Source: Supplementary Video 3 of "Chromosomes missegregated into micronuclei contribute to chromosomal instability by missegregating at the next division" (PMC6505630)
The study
The authors use PtK1 cells to ask what happens to whole chromosomes enclosed in micronuclei (small extra nuclei beside the main nucleus) when the cell next divides. Micronuclei were induced by 3 h in 20 µM STLC followed by washout; cells were imaged from about 24 h later, with no drug present.

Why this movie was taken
It is an example from long-term imaging of micronucleated cells that went through mitosis. Single panel, phase contrast, greyscale, no fluorescent marker; condensed chromosomes look phase-dense (dark). 40x/0.6 NA objective, one image every 3 min. The printed clock is in minutes relative to anaphase onset (0) and runs from -201 to 231 min. Scale bar 5 µm according to the video legend (the matching figure states 10 µm).

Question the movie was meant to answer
How do the chromosomes, including the one from the micronucleus, behave through this division, and what do the daughter cells look like afterwards?

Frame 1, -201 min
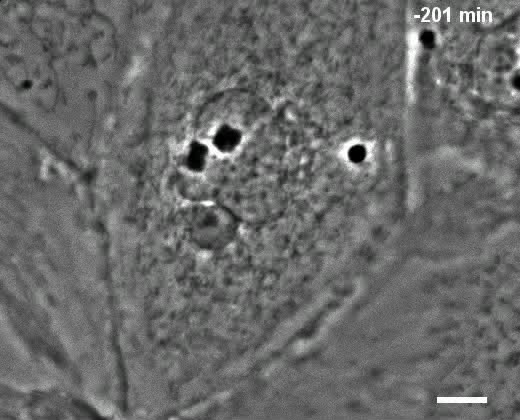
This PtK1 cell, a flat marsupial kidney epithelial cell, is still in interphase, with its genome split between a large main nucleus and a micronucleus. The main nucleus has a lobed outline and finely granular contents. The smaller round body pressed against its edge is most likely the micronucleus, with a smooth rim and a darker patch inside that could be a nucleolus or compact chromatin. No separate condensed chromosomes are visible and both boundaries look intact. The printed clock puts division more than three hours ahead, so the cell is probably in G2.

PtK1 cells have few, large chromosomes and stay flat through mitosis, so individual chromosomes can be followed by their phase density. STLC blocks the kinesin Eg5 and collapses the spindle to one pole. After washout, wrongly attached chromosomes can lag in anaphase and form their own envelope, the presumed origin of this micronucleus.

The movie asks whether the enclosed chromosome condenses, is released and joins the spindle in time, or whether it lags or missegregates again. Micronuclei in other cells often replicate poorly and import proteins weakly (PMC6051344). The two very dark, angular bodies inside the main nucleus are probably its nucleoli; the round, strongly haloed body out in the cytoplasm is a separate dense granule or droplet.

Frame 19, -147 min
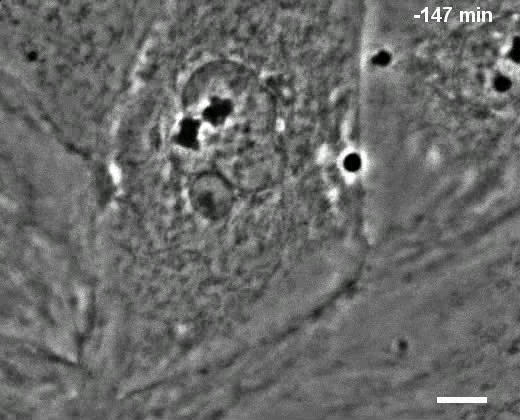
The cell stays in interphase and still keeps its genome in two compartments. The main nucleus and the micronucleus shift together by a few micrometres, still pressed against each other, and both rims remain continuous. The main nucleus looks slightly coarser inside, but no chromosome threads are resolved, so this is at most a hint of early condensation. The micronucleus keeps its single dark patch and shows no sign of condensing ahead of or behind the main nucleus.

The two very dark bodies travel with the nucleus for 54 min and become lobed, while the cytoplasmic granule stays round and moves differently, which supports reading the pair as nucleoli. If so, they should dissolve as the nucleus enters mitosis.

The cell also narrows as the border shared with its neighbour moves steadily inward, bringing that border up to the cytoplasmic granule. This is probably ordinary jostling within the epithelial sheet, since the cell remains flat and shows no mitotic rounding.

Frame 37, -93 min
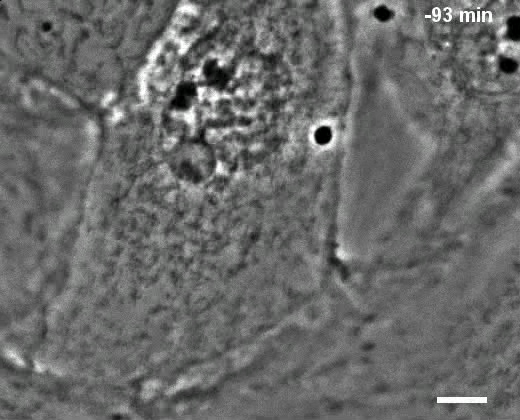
The main nucleus has entered prophase while the micronucleus lags behind. Chromatin in the main nucleus coarsens gradually from about -120 min, and by -93 min it is resolved into dark, thick threads, several lying side by side, as condensing chromosomes would. This supports the earlier hint of condensation. Rising Cdk1 activity and condensin loading probably drive it.

The micronucleus shares the same cytoplasm but keeps its smooth, rounded rim, pale interior and single dark patch, with no threads resolved. Its chromatin is therefore not visibly condensing in step. Micronuclei in other cells import proteins poorly and often replicate poorly (PMC6051344), so it may be short of condensation factors or still finishing replication; the movie cannot tell which.

The two presumed nucleoli persist at essentially unchanged size. One becomes more lobed, but neither dissolves, so nucleolar disassembly is not yet evident. The main nucleus's rim is now hard to trace, but condensed chromatin could mask it, so envelope breakdown is not established. The cell remains flat.

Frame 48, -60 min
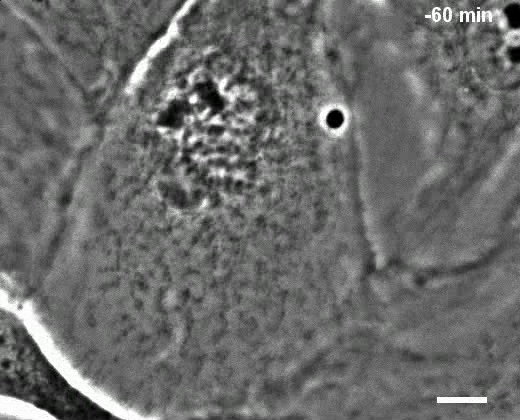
The main nucleus advances through prophase, slowly and without an abrupt transition. Its chromatin shortens and thickens into stacked, rod-like segments, clearest on the side near the micronucleus, as continued condensin-driven compaction would produce. The nuclear outline can still be traced in places, clearly so at -63 min, so the envelope is probably intact. Its faintness at -60 min is confined to that frame and could be focus; no chromosome has scattered and no spindle-cleared zone is visible. The two presumed nucleoli persist, ragged but still dense, so the dissolution predicted earlier has not happened and their identity remains unproven.

The micronucleus still shows no threads. Its upper rim becomes hard to follow while the dark patch stays as one compact mass. This could be envelope weakening, or only a focus change, and the patch could be chromatin or a nucleolus.

Both compartments move a few micrometres deeper into the cell. The cell stays flat and spreads wider, reversing its earlier narrowing, while a thick, bright-edged neighbour comes into view beside it.

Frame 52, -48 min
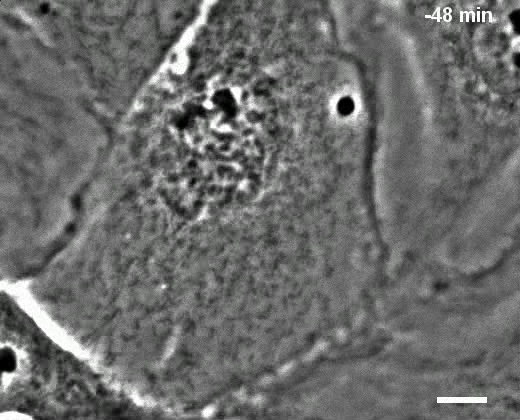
The main nucleus is still in prophase, and the micronucleus now shows the first sign that its own chromatin is reorganising. Its compact patch pales from about -57 min, then from -51 min gives way to a narrow, bent dark strand. This could be a chromosome condensing late, with the patch having been at least partly a nucleolus, but a focus shift or chromatin gathering at the rim could look similar. If it is condensation, the micronucleus was delayed rather than unable to respond to mitotic kinases.

The main nucleus's chromosomes remain short, dark, curved segments packed within one rounded territory, and part of its edge is traceable beside the cytoplasm, so the envelope still appears intact. The presumed nucleoli stay irregular and lose no measurable size over this interval, so they are not yet disassembling visibly.

The cell's lower junctions sharpen and one neighbour's border advances inward, perhaps through early retraction or neighbour pushing; the cell has not rounded.

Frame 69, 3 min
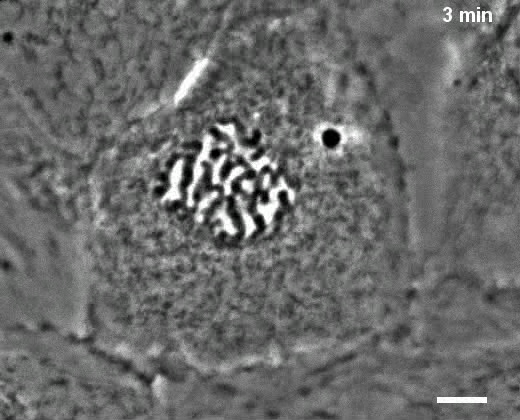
The main nucleus completes prophase and is close to envelope breakdown. Its chromosomes change gradually until -15 min, then compact quickly, and by 3 min they are thick, separate rods in a rounded territory that still excludes cytoplasmic granules. The two dark bodies keep their size until about -9 min, then collapse and are essentially gone by 0 min while the cytoplasmic granule is unchanged, which strongly supports their being nucleoli. Falling rRNA transcription under high Cdk1 activity probably drives this loss.

The micronucleus becomes a dark-rimmed ring with a pale centre by -42 min, probably chromatin condensing against its envelope. The ring is smaller at -30 min, faint at -27 min and untraceable from about -24 min. Its chromosome may have been released or may be hidden among the others; the movie cannot say which.

No metaphase plate or separated sister sets are visible, so zero here falls near the end of prophase rather than at anaphase onset. The cell's corners have pulled in, consistent with mild mitotic retraction.

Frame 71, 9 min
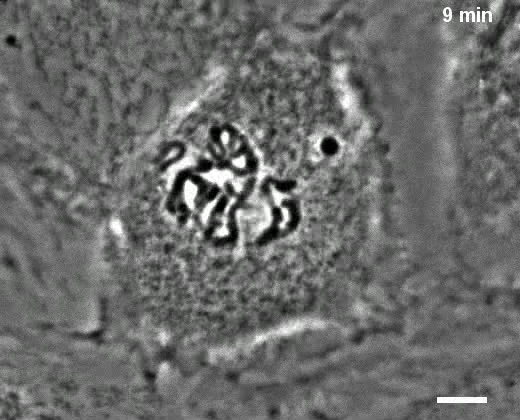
The nuclear envelope breaks down between 6 and 9 min, and the cell enters prometaphase. At 6 min the chromosomes still lie within one rounded, granule-free territory. One frame later they have regrouped into clusters, with bent arms and a gap between them that has partly lost its clear, bright look. Such an abrupt regrouping after hours of slow condensation suggests that microtubules have reached the kinetochores and motors are pulling, although the spindle itself is not visible.

A thin, hairpin-shaped chromosome now lies just outside the main group. It is paler than the rest, and faint paired lines were already present there, outside the nuclear territory, at 3 and 6 min. It is therefore a good candidate for the micronucleus chromosome, perhaps less condensed, but one lying out of focus could look the same.

The cell margin retracts on several sides, so mild mitotic rounding continues.

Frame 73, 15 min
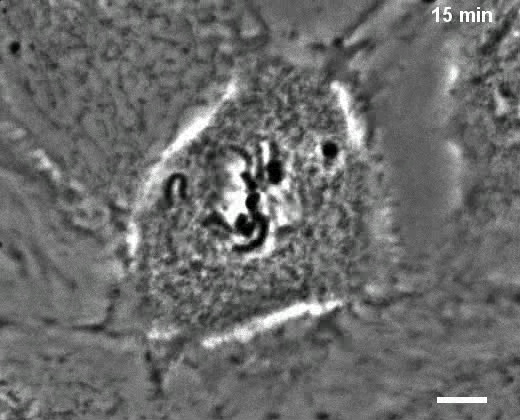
The main chromosomes congress within about 6 min, while the hairpin-shaped chromosome is left behind. At 12 min the loose clusters are already drawing together, and by 15 min most form an irregular column with pale, granule-poor zones on both sides, probably where spindle microtubules exclude organelles. A bipolar spindle is therefore likely. Arms still project to either side, so this is late prometaphase, not a finished metaphase plate. There is still no anaphase at 15 min, so the clock's zero is not anaphase onset.

The hairpin now lies well apart in granular cytoplasm near the cell margin. It is darker and sharper than at 9 min, so it is a real, condensed chromosome, not one of the group seen out of focus. It turns and shifts a few micrometres but does not approach the column. Its kinetochores may be poorly attached, or it may sit beyond a pole. Its micronuclear origin remains likely but unproven.

The cell's margins draw in and brighten, consistent with continued mild rounding.

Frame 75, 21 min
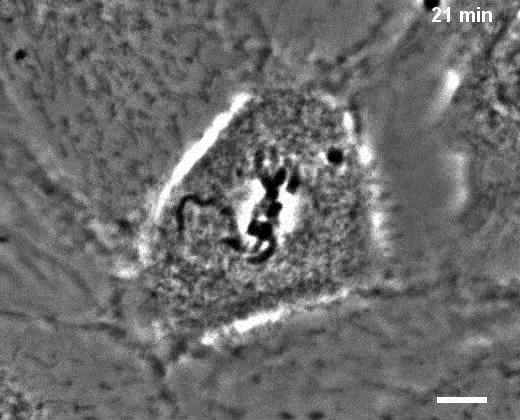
The micronucleus-candidate chromosome is now probably being drawn toward the spindle. It stays folded and apart at 18 min, then within 3 min opens into a long, thin, kinked thread. One end remains near the cell margin while the other reaches, with faint stretches, toward the edge of the spindle's clear zone. A microtubule catching its kinetochore and pulling one part inward while the arm trails would explain this fast, one-sided extension, but simple unfolding into focus could look similar. It is now as dark as the other chromosomes and at most slightly thinner, a difference close to what the optics can resolve. It has therefore largely caught up in condensation, and its width cannot say whether it is under-replicated, a single chromatid or stretched.

The main chromosomes keep aligning. Two small dark bodies flank the column at 18 min and are not separate by 21 min, so they may be chromosomes or arms joining it. The column is compact and the granule-free zones on both sides are sharper, supporting a bipolar spindle, but arms still project at both ends. The cell is close to metaphase, with no anaphase yet. Its margins continue to draw in.

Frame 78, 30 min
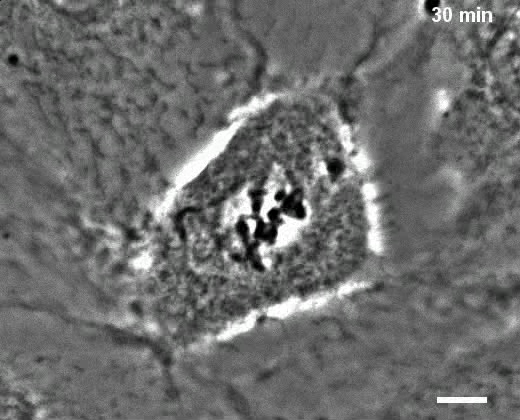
The spindle begins to turn while its chromosomes finish aligning, and the cell is in late prometaphase or metaphase. The main column holds its direction to 27 min, then by 30 min is a broader, oblique group tilted by roughly 15–20°, probably because the spindle is rotating while chromosomes oscillate under kinetochore pulling and polar ejection forces. A separate dark body appears in the clear zone at 27 min and is no longer separate by 30 min, so it may be a chromosome moving on or off the plate, or an arm seen end-on. Another dark body lies between the plate and the stray chromosome at 24–27 min; it could be an arm of the main group or the stray's inner end.

The micronucleus-candidate chromosome is not being reeled in. Its hooked end stays near the cell margin throughout, while its inner stretch is lost at 24–27 min and a faint line reappears at 30 min on a different path, toward the spindle's other edge. This weakens the steady-capture idea and favours a flexible arm swinging through focus, perhaps with weak or intermittent attachment. An unattached kinetochore there could sustain checkpoint signalling; no anaphase has begun.

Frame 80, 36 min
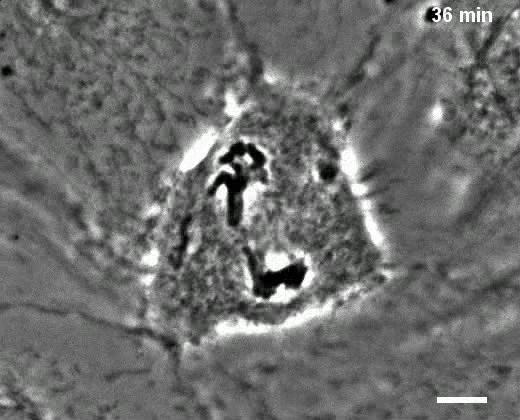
The cell enters anaphase between 30 and 33 min, so separase has presumably cut the cohesin holding sister chromatids together. By 33 min two sets have parted across the former plate, with arms trailing toward the midzone as kinetochore-led movement would leave them. By 36 min the sets are about half as far apart again and more compact, and granular cytoplasm fills the space between them. The spindle keeps rotating as it elongates, by roughly 40° between 30 and 36 min. One long arm trails from each set and the two tips nearly face each other, probably late-separating sisters, with no continuous bridge visible. There is no furrow yet.

The micronucleus candidate joins neither set, but it changes at the same moment. Its hook straightens, it shows two offset pieces at 33 min, and at 36 min it is one long thread beside the cell margin, level with the gap between the sets. Its own sisters may be coming apart without poleward pull, or one thread may have unfolded through focus.

Anaphase came only 21–27 min after envelope breakdown, so this chromosome caused no obvious long checkpoint arrest. In human cells, misaligned micronuclear chromosomes likewise caused no delay and recruited little Mad1 (PMC6051344). Here its kinetochore may be defective, signal weakly, or already be attached; the movie cannot tell which.

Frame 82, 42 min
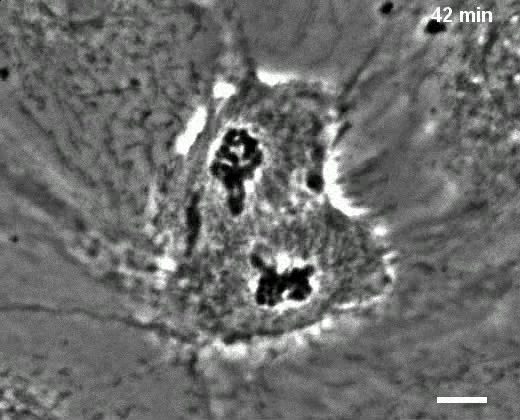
The cell moves from late anaphase into cytokinesis, 9–12 min after anaphase onset. Its margin bends inward slightly at 39 min and by 42 min forms a deep, one-sided notch, displacing the cytoplasmic granule. This is probably a RhoA-driven actomyosin furrow, positioned by midzone and astral microtubules. The opposite margin draws in much less, perhaps because neighbour contacts restrain it. Small blebs along the lower margin suggest that contractile pressure is pushing out weaker cortex.

The two chromosome sets separate only slightly further, with no more gain after 39 min. Their trailing arms shorten, roughly doubling the gap between tips with no visible bridge, so those late sisters have probably disjoined. The upper set gathers into a knobbly ring, with its arm still projecting, and the lower set becomes a compact lobed mass; no new envelope is resolved.

The micronucleus candidate lags near the cell equator, outside both sets. It keeps about the same length as at 36 min but becomes thicker, most clearly in its middle at 42 min, as if two strands overlapped there. It shifts inward with the nearby cortex, across from the furrow, so which daughter will inherit it is undecided.

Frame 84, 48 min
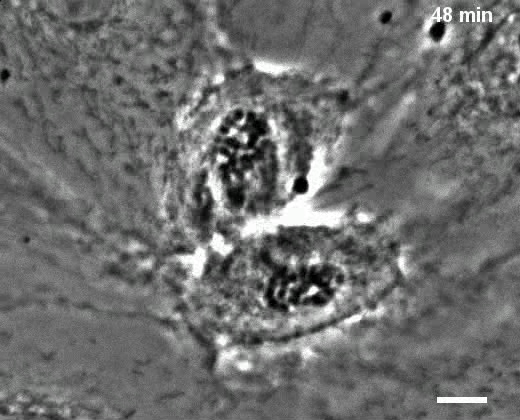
The cell nearly completes cytokinesis, and the furrow decides the stray chromosome's fate. The actomyosin furrow cuts in mainly from the side of the original notch and crosses most of the cell between 45 and 48 min, while a smaller indentation forms on the opposite margin. Only a narrow connection could remain near that margin; no midbody is resolved and abscission cannot be judged.

The micronucleus candidate ends up on the upper daughter's side, beside but separate from its main chromosomes. At 45 min it resolves into two offset, parallel rods, each about half the length of the earlier thread and overlapping in the middle. These are probably its two sister chromatids, parted from each other but not pulled to opposite poles, so both pass to one daughter; one chromatid folded on itself could look similar. By 48 min the strands are paler and blurred, through decondensation or defocus.

Both main sets loosen into beaded strands, probably as falling Cdk1 activity allows telophase decondensation. The upper set broadens into a smooth-edged oval that takes in its trailing arm, suggesting nuclear reassembly, though no envelope is resolved. The lower set keeps a short projecting arm.

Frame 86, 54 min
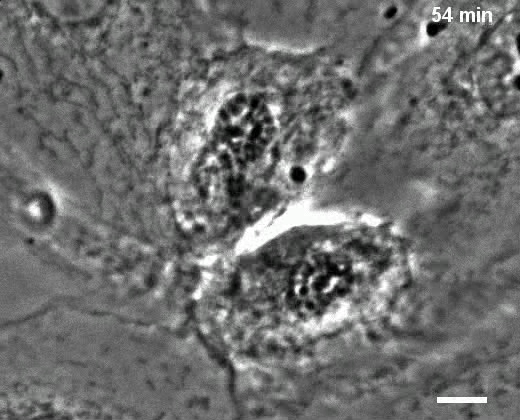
The two daughters move through telophase and begin to flatten again. Their chromatin keeps loosening as Cdk1 activity presumably falls: the lower set goes from a compact, thick-stranded mass to a rounder, paler-edged cluster of fine beads, and its projecting arm can no longer be distinguished. No continuous nuclear envelope is resolved in either daughter.

In the upper daughter, the clear gap between the main chromosomes and the stray chromosome's region persists at 51 min but is largely lost by 54 min. The main set now continues into a paler, mottled lobe on that side. The stray may be decondensing against the main nucleus, or even being enclosed with it, but overlap or nuclear rotation could look the same. Whether it re-forms a micronucleus remains open.

The cleft becomes one continuous slit by 51 min, then narrows at its far end by 54 min, probably as the daughters press back together. The lower daughter's sharp outer margin softens and the upper margin's halo thins, consistent with cortical relaxation and respreading. Abscission still cannot be judged.

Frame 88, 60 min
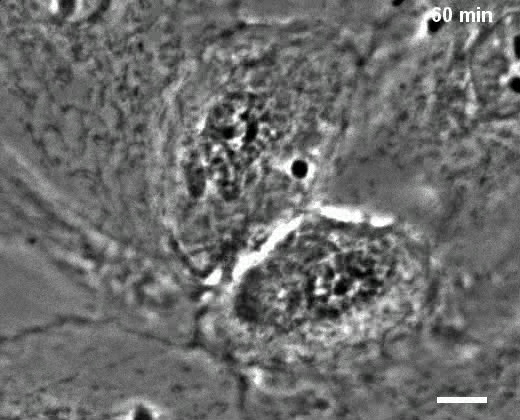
The daughters continue out of mitosis, decondensing their chromatin and respreading as mitotic kinase activity presumably falls. In the lower daughter, the compact beaded cluster loosens and widens, and one larger dark body stands out near its centre at 57 and 60 min. It could be an early re-forming nucleolus, or simply chromatin that is still compact.

The upper daughter's chromatin also pales and, by 60 min, resolves into a beaded main part with two dark, elongated lobes separated by a pale gap. The outer lobe lies where the stray strands lay at 45–48 min, and the inner one where the main set's trailing arm lay, so the outer lobe is probably the stray chromosome decondensing in place. It was faint at 51–54 min, so the link is good but not continuous. Fusion with the main nucleus, suggested at 54 min, therefore looks less likely, although no separate micronucleus with its own rim is resolved.

The upper daughter loses most of its bright halo and its cytoplasm looks thinner and flatter. The cleft narrows steadily and by 60 min is interrupted near the neighbour's corner, probably where the daughters are re-establishing contact. No midbody is identifiable.

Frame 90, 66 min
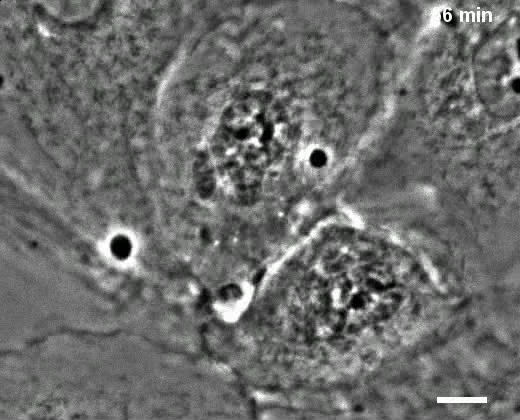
The upper daughter is rebuilding its nucleus, and one piece of chromatin now looks set apart from it. Of the two elongated lobes seen at 60 min, the inner one blends into the main chromatin mass, which becomes an oval with a more traceable edge. The outer one becomes a smoother oval body with a paler interior, divided from the main nucleus by a thin bright strip. It is probably a new micronucleus containing the stray chromosome, which weakens the idea of fusion. It keeps the stray's position beside the main chromatin, but the stray was faint for two frames in telophase, and a nuclear lobe could look similar.

In the lower daughter, the single dark body persists while the surrounding chromatin keeps loosening, so a re-forming nucleolus becomes more likely. Two dark bodies also persist in the upper nucleus.

The cleft thins as the daughters respread and press together. Small dark bodies appear at its far end by 63 min, probably blebs or ruffling membrane; a midbody remnant is possible but not resolved.

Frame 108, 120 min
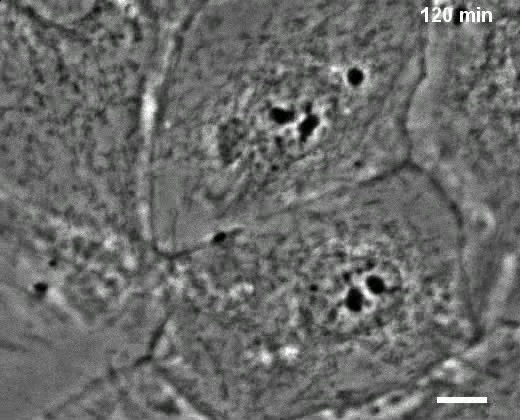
The daughters return to interphase: they rebuild nucleoli, decondense their chromatin and spread flat. In the lower daughter, the single dark body becomes two by 75 min. These grow larger and rounder while smaller nearby specks become fewer, as expected when prenucleolar material gathers around active rDNA once Cdk1 activity falls. The upper daughter's two dark bodies also enlarge and stay next to each other, so their identity as nucleoli is now strongly supported. This happens mostly by 93 min, then slows.

The upper daughter still has a separate-looking oval of chromatin beside its main nucleus. At 120 min it is darker and grainier than its surroundings and has no nucleolus. A micronucleus decondensing slowly would explain this, but the bright strip seen at 66 min is no longer clear, so a nuclear lobe remains possible.

The bright cleft becomes a thin, straight border by 93 min, which suggests renewed cell–cell adhesion. A dark body persists on it, near where the last connection lay, so a midbody remnant is now more likely than a bleb.

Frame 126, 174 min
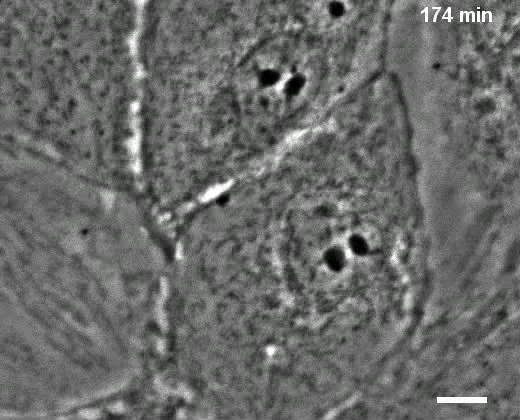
The daughters settle into early G1, and the upper one keeps a compartment that is now best read as a micronucleus. Beside its main nucleus, the grainy oval shows a distinct rim of its own at 132–144 min and is set apart again at 165–171 min. It is less distinct in between and at 174 min, probably as it drifts in focus. This weakens the nuclear-lobe alternative. It still has no visible nucleolus, perhaps because its chromosome lacks active rDNA or imports proteins poorly. Its identity as the stray chromosome remains inferred.

The main nuclei mature: their outlines become traceable from about 147–156 min, and the paired nucleoli round up, with fewer specks around them by 174 min, presumably as nuclear import and rRNA synthesis resume.

The border between the daughters brightens again from 129 min, so the adhesion suggested at 120 min is incomplete or being remodelled. The presumed midbody remnant sits just on the lower daughter's side at 165–168 min but touches the border again by 174 min, so abscission still cannot be judged. That daughter also lengthens upward alongside its neighbour, its outer margin straightening under probable junctional tension.

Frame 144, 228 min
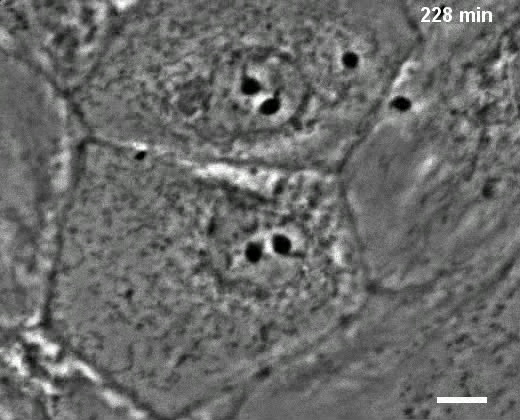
The daughters remain in early G1, and the micronucleus persists in the upper one as a separate compartment. Its grainy oval is clearest at 183 and 216–222 min and stays beside the main nucleus through 228 min, with a traceable rim in several frames. This strengthens the micronucleus reading and argues against refusion, at least within about 3 h of cytokinesis. It still forms no visible nucleolus, while both main nuclei keep their paired nucleoli. Its likely source remains the chromosome that never joined either anaphase set, so missegregation has probably recreated a micronucleus in one daughter.

The lower daughter withdraws its upper tip and advances on the opposite side, carrying its nucleus along. The daughters' shared border swings from oblique to nearly level, mostly by 210 min, probably through actomyosin tension and crawling. A bright wedge persists along part of it, so contact is still uneven. The presumed midbody remnant still hugs this border, so abscission remains unresolved.

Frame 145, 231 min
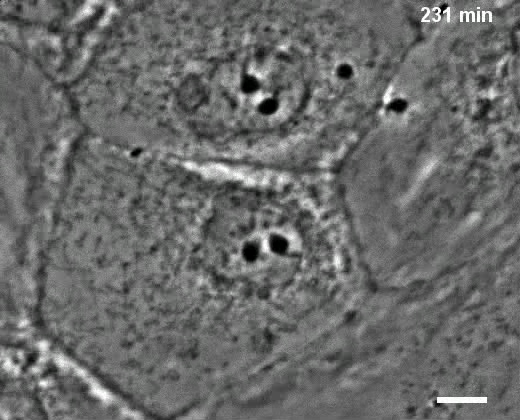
The daughters remain in early G1, and little changes in 3 min. The upper daughter's micronucleus is easy to recognise: a small, round, grainy compartment with its own dark rim, set off from the main nucleus by a strip of cytoplasm. The main nucleus's outline sharpens too, so this is probably better focus, not new envelope assembly. It strengthens the micronucleus reading over a nuclear lobe. It still lacks a visible nucleolus, while both main nuclei keep two.

The lower daughter's outer margin advances slightly toward its neighbour, continuing its spreading, and the presumed midbody remnant stays at the daughters' shared border, leaving abscission unresolved.

Overall, the micronucleus chromosome probably condensed late, failed to join the plate, and in anaphase lagged near the equator, where its sisters probably parted without moving to opposite poles. Both appear to have passed to one daughter and been enclosed again. The link to the old micronucleus was lost before envelope breakdown and the stray was faint briefly in telophase, so this remains an inference. The lower daughter shows no micronucleus; actual chromosome numbers cannot be judged here.

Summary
This PtK1 cell entered mitosis with its genome in a large nucleus and, most likely, one micronucleus (-201 min). The main chromatin condensed into threads by -93 min. The micronucleus lagged, first showing a strand at about -51 min and a chromatin-like ring by -42 min. The main nucleoli kept their size until about -9 min and were gone by 0 min, presumably under high Cdk1 activity.

The envelope broke down at 6–9 min, and probable spindle forces gathered the chromosomes into a column by 15 min. Sister sets separated between 30 and 33 min while the spindle rotated, so printed zero falls near envelope breakdown, not anaphase onset. One chromosome stayed near the cell margin, then lagged near the equator in anaphase and resolved into two parallel rods at 45 min.

A mostly one-sided furrow, probably actomyosin-driven, cut the cell at 39–48 min and left this chromosome with the upper daughter. As chromatin decondensed, the daughters respread, and each rebuilt two nucleoli between 60 and 120 min. The upper daughter kept a small separate compartment, suggested from 66 min and clear at 183, 216–222 and 231 min. Abscission was not resolved.

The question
The movie answers this largely. The main chromosomes condense, congress and separate into two sets without a visible bridge (3–42 min). The presumed micronucleus chromosome condenses late and never aligns; its sisters probably part from each other without reaching the poles, and both pass to one daughter (9–48 min; clearest at 15, 36 and 45 min). That daughter has a main nucleus plus a probable micronucleus, while the other shows only a main nucleus (231 min). Both spread flat and look like interphase cells.

The identity link is inferred: the old micronucleus became untraceable from about -24 min. The later link is better, since the stray was faint only at 51–54 min and the new compartment appears in its place. Chromatid number, chromosome counts and attachment cannot be proved without labels.

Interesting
1. Anaphase began 21–27 min after envelope breakdown despite the unaligned chromosome, much like the 18–24 min in a companion recording where no chromosome stayed off the spindle. In human cells, misaligned micronuclear chromosomes also caused no delay and carried little Mad1 and CENP-A (PMC6051344). The timing is clear; the cause here is a guess. Mad1 or Mad2, kinetochore and tubulin imaging, with and without Mps1 inhibition, would test this.

2. The stray chromosome condensed late but was as dark as the others by 12–15 min and at most slightly thinner, close to the optical limit. The late condensation is fairly sure. The two rods at 45 min favour a replicated chromosome with two chromatids, though one folded chromatid is possible. EdU labelling before mitosis, with condensin staining and paired-centromere counts, could separate these.

3. The new micronucleus formed no visible nucleolus within about 3 h, while both main nuclei regained two. It may carry no rDNA, or import poorly, as micronuclei do in other cells (PMC6051344). The absence is moderately sure, given focus drift. rDNA FISH, fibrillarin staining and an NLS-GFP import reporter would distinguish these.

